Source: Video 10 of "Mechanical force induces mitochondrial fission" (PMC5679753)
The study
The authors apply mechanical stimuli to cultured human cells in several ways (motile intracellular bacteria, an atomic force microscope tip, growth on an uneven surface) and film how the mitochondria respond.

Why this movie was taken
It belongs to the uneven-surface experiments. A U2OS KERMIT cell (human line stably expressing mtBFP, a blue fluorescent protein targeted to the mitochondrial matrix) grows on a piece of gramophone record, which has grooves about 40 µm deep and 80 µm wide separated by flat ledges. The authors chose cells that had mitochondria spanning the edge between ledge and groove at the start. Single panel, grey scale with mitochondria dark on a light background. A temporary overlay with labels marks ledge (green, top), edge (uncoloured strip) and groove (red, bottom); it is not signal. In the second part, blue and orange arrowheads added by the authors mark mitochondria of interest. A clock is printed in the last frame (16:20, probably min:s); frame interval and scale are not given.

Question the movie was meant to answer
How do mitochondria at the edge behave over time, compared with those on the ledge and in the groove?

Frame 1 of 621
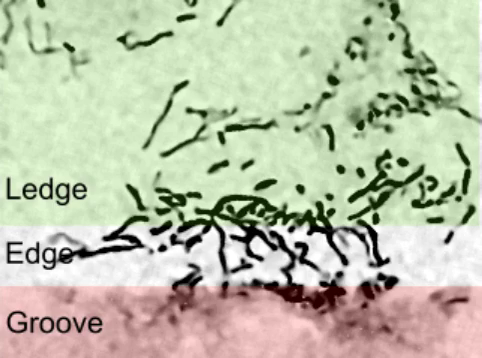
A U2OS cell drapes over the rim between a flat ledge and a deep groove, so its mitochondria have to follow a bend in the cell body. The mtBFP marker fills the mitochondrial matrix and shows the organelles only; the plasma membrane, cytoskeleton and ER are unlabelled. In mammalian cells, motors move mitochondria along microtubules, mitofusins and OPA1 fuse them, and the dynamin-related GTPase Drp1 constricts and divides them, often where ER tubules or actin have already narrowed them. The experiment asks whether bending or squeezing at the edge changes that balance, for example by promoting division, with the ledge and groove mitochondria of the same preparation as comparison.

At the start, the edge holds a dense set of mitochondria, many of them long, some apparently branched or kinked, and several run from the ledge side down toward the groove. These tubules are still continuous, so being at the edge has not simply reduced them to fragments. The ledge population is mixed, with isolated rods and threads alongside clusters of short, round mitochondria. Most groove mitochondria lie below the focal plane and blur together, so their shape cannot be judged. One frame cannot show fission, fusion or strain.

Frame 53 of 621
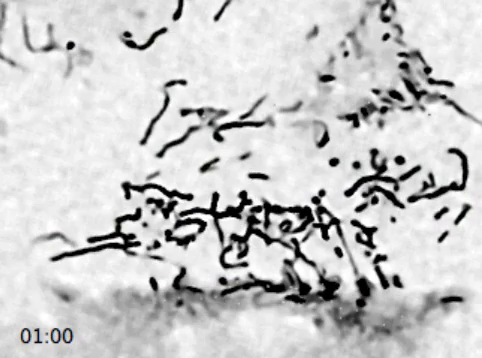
The edge mitochondria divide and remodel within the first minute, while most long rods farther back on the ledge barely move. By 0:20 a kinked tubule that reached the groove rim parts near its bend, its lower piece folding into a hairpin at the rim, and a straighter neighbour sheds a short rod from its tip that is still free at 1:00. Farther right, a tubule with a small foot is reduced to an upper remnant and short pieces by 1:00. Pieces that stay apart and change shape favour fission over brief defocus; Drp1 probably makes the cuts, but it is unlabelled.

Joining is also apparent. A straight tubule pointing at the groove meets a short rod lying beside its tip, the pair forms an L by 0:40, and the corner rounds into a hook by 1:00, so this organelle is flexible rather than held taut. To its right, a faint spur on the network grows into a thin, straight thread that nears the rim by 0:40 and meets a thicker mitochondrion already lying there by 1:00. In other cells the motor KIF5B draws out such tubules along microtubules (PMC7478960), so a motor is likely here. On the ledge, a short rod joins its longer neighbour and separate rods to the far right form an arch. Fusion is likely, but matrix fluorescence alone cannot exclude contact.

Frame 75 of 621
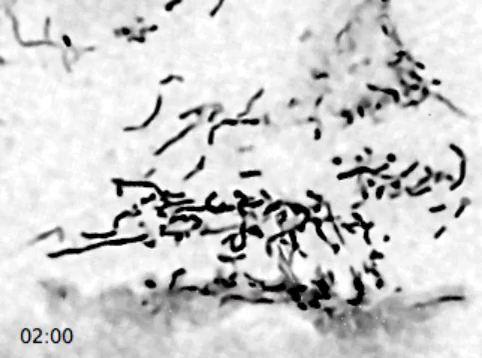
Several edge mitochondria now divide where they run down toward the groove. The hook loses the stem tying it to the ledge-side network by 1:20, and by 2:00 it has shed its tail as a short rod. Another tubule reaching the rim at 1:20 ends in a free stub by 1:40. The drawn-out thread remains continuous through 1:40, and the matrix signal in its lower half more than doubles between 0:40 and 1:20, yet by 2:00 a gap separates its ledge-side stub from the body at the groove rim. The thread is therefore not slowly emptied of matrix before it parts; Drp1 could cut it within the last 20 s, or it could pull apart. In other cells, division of tubules pulled out by motors depends on Drp1 and its receptor MFF (PMC10998583), which favours a cut. A matrix gap could also be a segment too thin or out of focus to detect.

Division is not confined to the edge: on the ledge, a curved mitochondrion breaks into a cluster of short pieces, a long slanted rod loses its bent tip, and the far-right arch comes apart after 1:20, so its earlier joining was a transient fusion or just contact. Many ledge rods stay intact, but this interval alone cannot establish a higher fission rate at the edge.

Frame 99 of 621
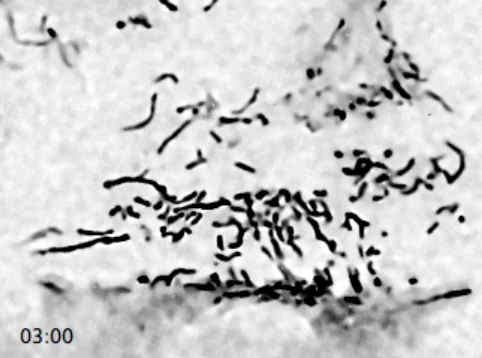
The edge network breaks into shorter units over this minute. Toward its outer left side, a stepped tubule stays whole to 2:20, but by 2:40 it is a straight rod plus several short pieces. The middle of the network, a connected mesh at 2:00, is largely separate rods by 3:00, several pointing toward the groove, although crowding hides some parentage.

To the right, a long tubule descending toward the groove keeps its bulbous tip and at 2:40 puts out a very thin thread toward the rim. By 3:00 only a short stub remains, so the thread probably broke or retracted. This again suggests a pull across the edge, perhaps by motors, without showing whether Drp1 finishes the cut.

Ledge mitochondria also remodel: a hooked one sheds its short arm at the bend by 2:20, while rods in the right cluster link into a chain by 2:40 and mostly separate by 3:00. Isolated ledge rods mostly persist, consistent with more division at the edge but not yet a measured difference in rate.

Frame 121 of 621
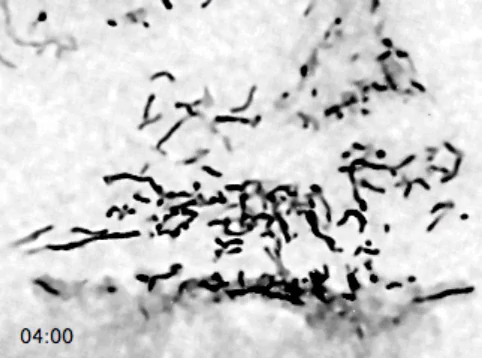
Joining partly offsets division over this minute, so the edge is not simply fragmenting. In the middle of the edge network, rods that looked separate at 3:00 lie in linked loops by 4:00; this probably includes fusion, though crowded tubules that cross or touch would look the same. Division continues nearby: the long tubule along the ledge side of the network is continuous at 3:20, then shows gaps and short pieces by 4:00.

The clearest growth is on the ledge to the right, where short mitochondria line up into an arch by 3:40. A branch from it lengthens within about 20 s into a thin process with a swollen tip pointing toward the edge. A microtubule motor pulling at the tip could do this, so thinning and stretching do not require the bend.

The tubule descending toward the groove stays intact; its bulb flattens and its thread does not regrow. Bending at the edge therefore does not commit a mitochondrion to rapid division.

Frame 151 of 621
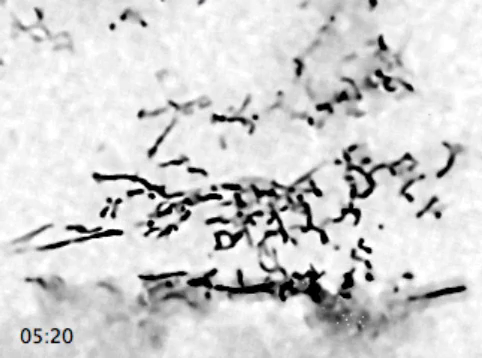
The edge mitochondria keep exchanging connections, and thinness alone does not make them break. The fine tubules between the network and the groove rim curl into a slack loop between 4:20 and 5:00, and a branch from the network meets the loop by 5:20. They stay narrow without being pulled straight, so a thin tubule is not necessarily under tension or about to divide.

Nearby, a ladder of short rods becomes a closed ring by 5:20, probably by fusion, while the loop farther left opens into separate rods. The descending tubule persists and gains side contacts.

On the right of the ledge, the thin process parts from its arch near the base by 4:40, and its freed piece then meets the hooked mitochondrion below; matrix signal cannot distinguish fusion from contact. Between 5:00 and 5:20, the edge network sends a straight, thin thread toward this ledge cluster. Its speed and straightness suggest a motor pulling along a microtubule, here away from the groove.

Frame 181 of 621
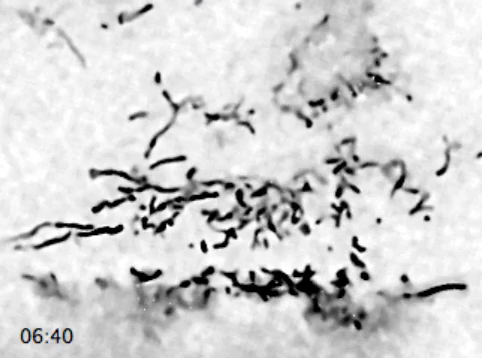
The edge network loses its thin bridge to the groove rim. The slack loop, with a fine strand reaching the rim, persists to 5:40, but by 6:00 a gap has replaced it, with short stubs above and a curved remnant at the rim. Because the loop was curled rather than taut, simple overstretching is a poor explanation; Drp1 division, retraction or a shift out of focus all remain possible.

The descending tubule, intact for several minutes, sheds its bulb as a short mitochondrion by 5:40. The remaining arm then curls and meets its neighbour in a closed loop by 6:00, probably by fusion. The earlier ladder-ring opens by 5:40 and breaks up by 6:00. The thread toward the ledge parts from its base by 6:20 and bends by 6:40, as if tension had been released.

Division also reaches a mitochondrion that does not cross the bend: the long one running along the edge at the far left, narrowed to a waist at 5:20, is two rods by 5:40 and stays so. On the ledge, the hooked one to the right becomes short pieces by 6:00. At the network's outer left, paired short rods form a longer one by 6:40, so joining continues.

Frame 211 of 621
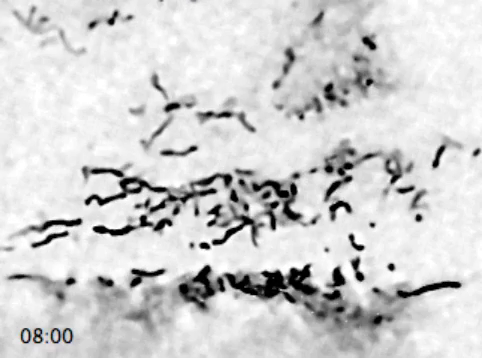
The edge mitochondria keep exchanging partners, with no net move toward fragments. Near the groove-facing side of the network, a tubule closes into a ring by 7:00 and opens again by 7:40. The tubule beneath it is beaded at 7:40 but a smooth rod by 8:00, so a transient constriction need not end in division. To the right, short branched pieces give way to one arched mitochondrion by 7:40, probably through fusion, though a branch may also have been lost.

A fine branch points from the network toward the groove, but none visibly reaches the rim, so the bridge lost at 6:00 is not rebuilt. On the ledge side, a thin process extends toward the ledge cluster by 7:40, and a row of dots lies there at 8:00. This could be division or pearling (a tubule beading while still joined by invisible necks).

The ledge cluster's ring also breaks up, and a rod farther back becomes beaded. A long rod along the groove rim stays whole, so position near the edge alone does not set its fate.

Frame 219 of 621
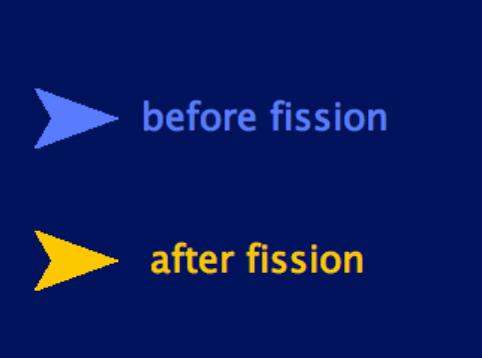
No mitochondria are visible here: a legend card interrupts the movie after 8:00, so it adds nothing about the edge network. It does show that the authors' arrowheads will mark mitochondria before and after fission, so the next part concentrates on division at the expense of the fusion and contacts that accompanied it in the first eight minutes.

The useful test for each marked mitochondrion will be whether a continuous matrix tubule becomes two pieces that then move independently. That would separate division from pearling, in which beads stay joined by necks too thin to detect, and from a segment slipping out of focus. Even convincing divisions would not identify Drp1 or bending as the cause, since neither is labelled or measured. Because the marked examples are selected, they can show where fission happens but cannot alone give its rate at the edge relative to the ledge.

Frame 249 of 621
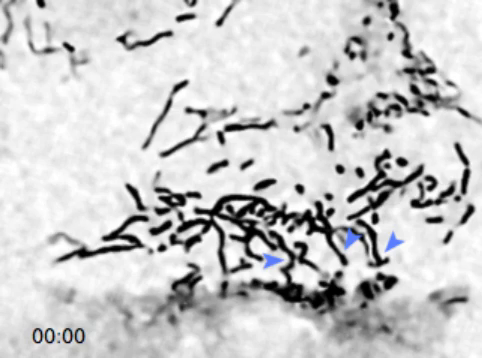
Three edge mitochondria that the authors mark as about to divide are still whole, and all run from the ledge side toward the groove. One snakes down to the groove rim with sharp kinks near its arrowhead, one descends nearly straight to a blunt tip short of the rim, and one bends near its base into a small foot. None is clearly pinched at the marked site, so any constriction has not begun or is too fine to resolve. The kinks could mark sites of bending strain, but the straighter tubule shows that a visible kink is not common to all three.

The clock is back at 00:00 and the mitochondria match the opening, so the sequence is being replayed and divisions already noted must not be counted twice. All three arrowheads are at the edge, although ledge mitochondria also divided earlier, so their placement is selection, not evidence of a higher rate.

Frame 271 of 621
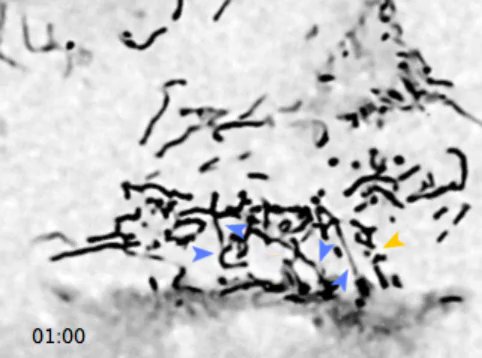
All three marked edge mitochondria divide within the first minute. The kinked tubule parts near its bend by 0:20: the upper arm stays with the network, while the lower piece folds into a hairpin at the groove rim. The straight tubule sheds a short rod from its tip by 0:20, still free at 1:00. The third looks narrower at 0:40 and by 1:00 is an upper remnant with short pieces nearer the rim. Because the first two stay parted while their pieces change shape or orientation, fission is more likely than pearling or brief defocus.

Only one divided at an obvious kink, so sharp bending is not required. Drp1 acting on narrowed sites is the likely mechanism, but it is unlabelled. The thread growing toward the rim from 0:20 and the tubule that joined a rod and curled into a hook, now marked, remain continuous.

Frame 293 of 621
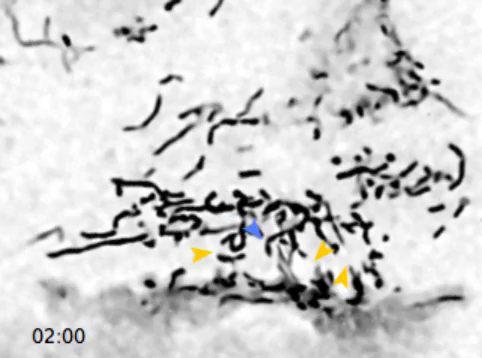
The hook divides at two sites in this minute, both marked by the authors. The stem tying it to the ledge-side network parts by 1:20, and its freed arm curls over by 1:40, as if a pull had been released. By 2:00 the tail is a separate short rod, while the rest forms a loop that seems to meet the neighbouring network, so one organelle is cut twice and keeps or gains a partner.

The tubule reaching the groove rim parts by 1:40. The drawn-out thread stays continuous through 1:40, with its lower part carrying more matrix signal at 1:20 than when it first neared the rim, then separates within the next 20 s; its rim-side body becomes tapered and curved. That reshaping favours a real break over defocus, and the filled thread argues against slow emptying beforehand, with Drp1 or rupture still possible. The ledge divisions seen earlier carry no arrowheads, so the marks do not measure an edge bias.

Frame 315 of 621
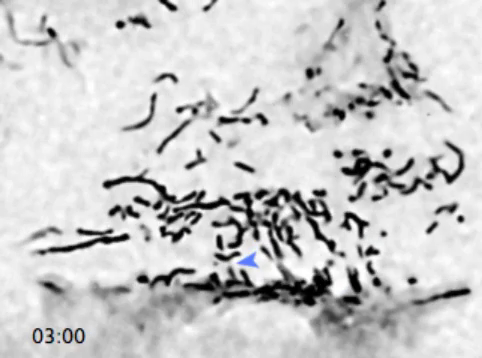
The replay supplies a parent for some of the edge fragments I had left untraced at this stage. A curved arm of the middle network, marked as about to divide at 2:00, parts by 2:20, and a short rod below the gap remains separate through 3:00, favouring fission over brief defocus. The surrounding tubules rearrange quickly, so the pull on this arm cannot be judged.

Products of one division can soon become candidates for another. The hook's remaining loop, which bears no new mark, opens by 2:40 into an arc and a short rod. The tail it shed is now marked too: from 2:20 to 3:00 a faint strand appears to run from it toward the groove rim. That could be a stretched matrix tubule that will divide there, but its continuity is uncertain and no completed cut is visible.

On the ledge, a cluster of mitochondria compacts into a dense knot at 2:40 and opens into a ring by 3:00, suggesting crowding or coiling rather than lasting fusion.

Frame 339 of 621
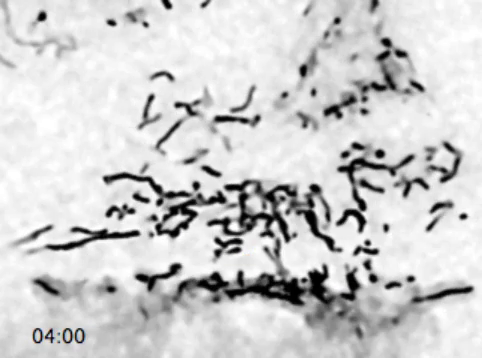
The marked hook tail appears to lose its link to the groove. The faint strand running down from it at 3:00 is gone by 3:20, and the gap persists to 4:00 while the tail stays with the rods above. Upright stubs at the groove rim lie over along it by 3:20, but an upright one stands there again by 4:00, so their tilt is ordinary movement as plausibly as recoil from a released pull. A second division of the same lineage is plausible, but the strand was so faint that its original continuity remains uncertain.

Nearby, another tubule still reaches the rim, blurring as it descends, and meets a neighbour in a Y by 4:00. Crossing the edge therefore does not by itself force rapid division.

On the ledge, the coiled cluster unpacks into a ladder by 3:20 and an arch by 3:40, whose swollen-tipped branch then extends toward the edge. The persisting arch makes some fusion likelier than the crowding or coiling I favoured earlier, and a motor pulling the tip would explain the thin stalk.

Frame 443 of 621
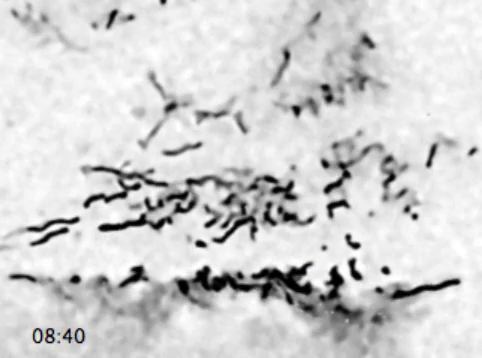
By 8:40 the edge mitochondria have separated into a ledge-side network and a groove-rim population, with no visible tubule joining them. The Y-shaped bridge and the long descending tubule of 4:00 are gone, and only a few short pieces lie between. This extends the loss of the bridge seen at 6:00 and fits division outpacing any reconnection across the bend, although a very thin or defocused bridge could be missed.

The middle of the network is now mostly short rods, but an oblique, branched mitochondrion persists on its groove-facing side. Long mitochondria also remain at its outer left and at the right of the groove rim, mostly running along the edge. Lying across the bend may therefore favour division, but the long mitochondrion along the far left of the edge also divided, by 5:40, and microtubule orientation could produce the same pattern.

On the ledge, separate rods now meet in a three-armed form, by fusion or contact, while the right-hand arch has given way to zigzagging short pieces. Ledge mitochondria thus remodel too, and their paler signal may partly reflect focus.

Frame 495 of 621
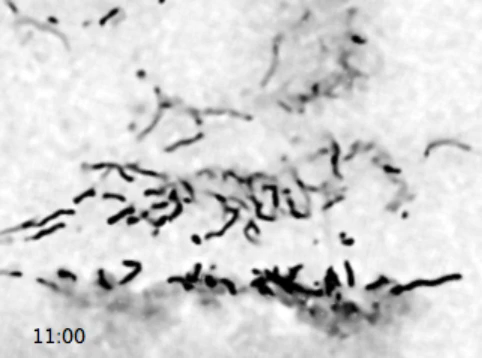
The edge network keeps dividing and joining, but it does not rebuild a visible bridge to the groove. The thick mitochondrion lying along its outer left, whole at 9:00, shortens and becomes several pieces by 9:40. This weakens my suggestion that lying across the bend favours division, since this one ran along the edge.

Elsewhere in the network, mitochondria curl. A groove-facing stub closes into a small ring by 9:40 that largely persists, and a larger ring to its right opens after 10:20 into angular, longer tubules by 11:00. Both suggest slack, flexible organelles, with joining likely but contact possible. The oblique mitochondrion beside them persists. At the groove rim, the crowded band separates into two groups, though parentage there is hidden.

On the ledge, the three-armed mitochondrion loses a dot from one arm by 9:40 but keeps its junction, which makes fusion likelier than contact. Two pieces at the far right form a lasting arch by 10:20, so joining is not confined to the edge either.

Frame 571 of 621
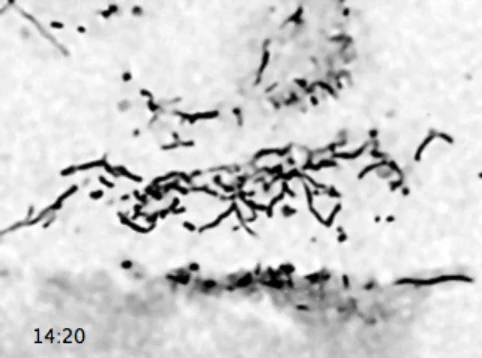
The edge network sends a tubule toward the groove but does not restore a lasting bridge. A fine process extends from the right of the network by 11:20, with a fainter continuation that fades in the gap and is lost by 11:40. By 12:00 the process curves away from the rim, and through 13:00 its outer arm runs as a faint thread toward the ledge mitochondria on the right. That thread is gone by 13:40, leaving a loop with one free arm that sharpens into a kinked V by 14:20. A motor probably drew it out; its curve argues against a steady pull across the bend.

The small ring beside the oblique mitochondrion opens into a hook by 11:20, so it was less lasting than I suggested, while the oblique mitochondrion itself persists. On the ledge, the three-armed mitochondrion loses its descending arm by 12:20 and its remnants later separate, so division continues there too.

Between 13:00 and 13:40 focus shifts toward the ledge, so the network's denser, more connected look is not clear evidence of fusion. Apart from short free pieces, no distinct bridge crosses the gap at either focal level, making a merely defocused bridge less likely.

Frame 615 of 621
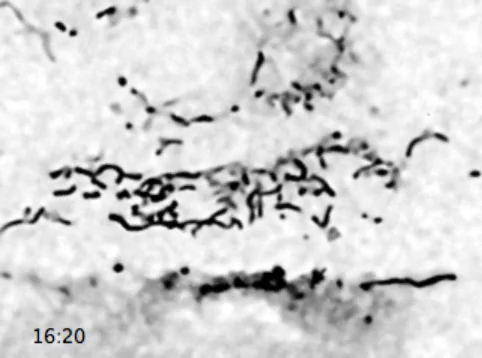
The edge network divides and swaps partners to the end, still without rebuilding its bridge to the groove. The kinked V stays tied to the network through 15:20, but by 15:40 its long arm has parted and the V remains a free mitochondrion through 16:20. The cut falls along the arm while the sharp kink survives, so the bend within this tubule did not set its division site. Drp1 is the likely cutter, though unlabelled here.

The central hub loosens into mostly separate rods by 16:00. The oblique mitochondrion, long persistent, parts from the hub by 15:40. It then meets the curved tubule to its left, making an apparently continuous mitochondrion along the groove-facing side by 16:20. Fusion is likely, but contact would look the same this soon. The long rod on the groove rim stays whole.

The movie thus shows repeated fission and eventual loss of mitochondria spanning the bend, amid continued joining. It does not prove that the edge caused the fission, because ledge mitochondria also divided and most groove ones were unreadable.

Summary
In this U2OS cell, mitochondria are flexible tubules that, in mammalian cells generally, are moved by motors, joined by mitofusins and OPA1, and cut by Drp1. Only their matrix is labelled here. At 0:00 several tubules run from the ledge-side network toward the groove. Within the first minute, three edge tubules, later marked by the authors, divide. A thread that grows from the network to a mitochondrion at the rim gains matrix signal, then parts between 1:40 and 2:00, and a hooked mitochondrion, formed when a tubule met a rod, loses its stem by 1:20 and its tail by 2:00. Joining continues alongside: rods link into loops by 4:00, and rings form and reopen through 8:00. Ledge mitochondria also divide, join and send out thin processes. The fine bridge to the rim disappears by 6:00, and by 8:40 no visible tubule crosses the bend. A process sent toward the groove at about 11:20 curves away toward the ledge instead. At 16:20 the edge network still contains long mitochondria, so it has separated from the groove-rim population without collapsing into fragments.

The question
Partly answered. Edge mitochondria divide repeatedly while also joining, and those spanning the bend are progressively lost. The clearest divisions are in frames 249 to 293 (0:00 to 2:00, a replay of the opening), where pieces stay parted and change shape independently; frames 443 to 615 (8:40 to 16:20) show the gap, holding only short pieces and, near 11:20, a faint process that does not last. Many isolated ledge rods persist early on, consistent with more division at the edge, but other ledge mitochondria divide too (2:00, 6:00, 12:20). Groove mitochondria are mostly out of focus, so that comparison fails. The arrowheads mark selected events in one cell, so neither a higher edge rate nor bending as its cause is established.

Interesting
1. The bridge across the bend is not lastingly rebuilt from 6:00 to 16:20, although joining continues on the ledge side. Microtubules may reorient along the edge, or few mitochondria may enter the gap. The gap is fairly certain, the cause is not. Image microtubules and mitochondria in three dimensions, then follow photoactivated matrix signal across the bend.

2. Thin processes also grow where nothing crosses the bend: one with a swollen tip on the ledge (by 4:00), and a thread away from the groove (5:20). In other cells KIF5B pulls out such tubules (PMC7478960), and motor-pulled tubules then divide with the help of Drp1 and MFF (PMC10998583). Motors may therefore stretch mitochondria here without any bend. Moderately sure. Deplete KIF5B or depolymerise microtubules and count new processes and the divisions that follow them.

3. Thinness, kinks and orientation predict division poorly: a slack, narrow loop persists for about a minute, a long mitochondrion running along the edge rather than across it divides by 5:40, and the V-shaped mitochondrion is cut along its arm by 15:40 while its kink survives. Local Drp1, ER or actin may choose the site. Tentative, from few examples. Image Drp1 and ER with an outer-membrane marker, and compare cut sites with local curvature.

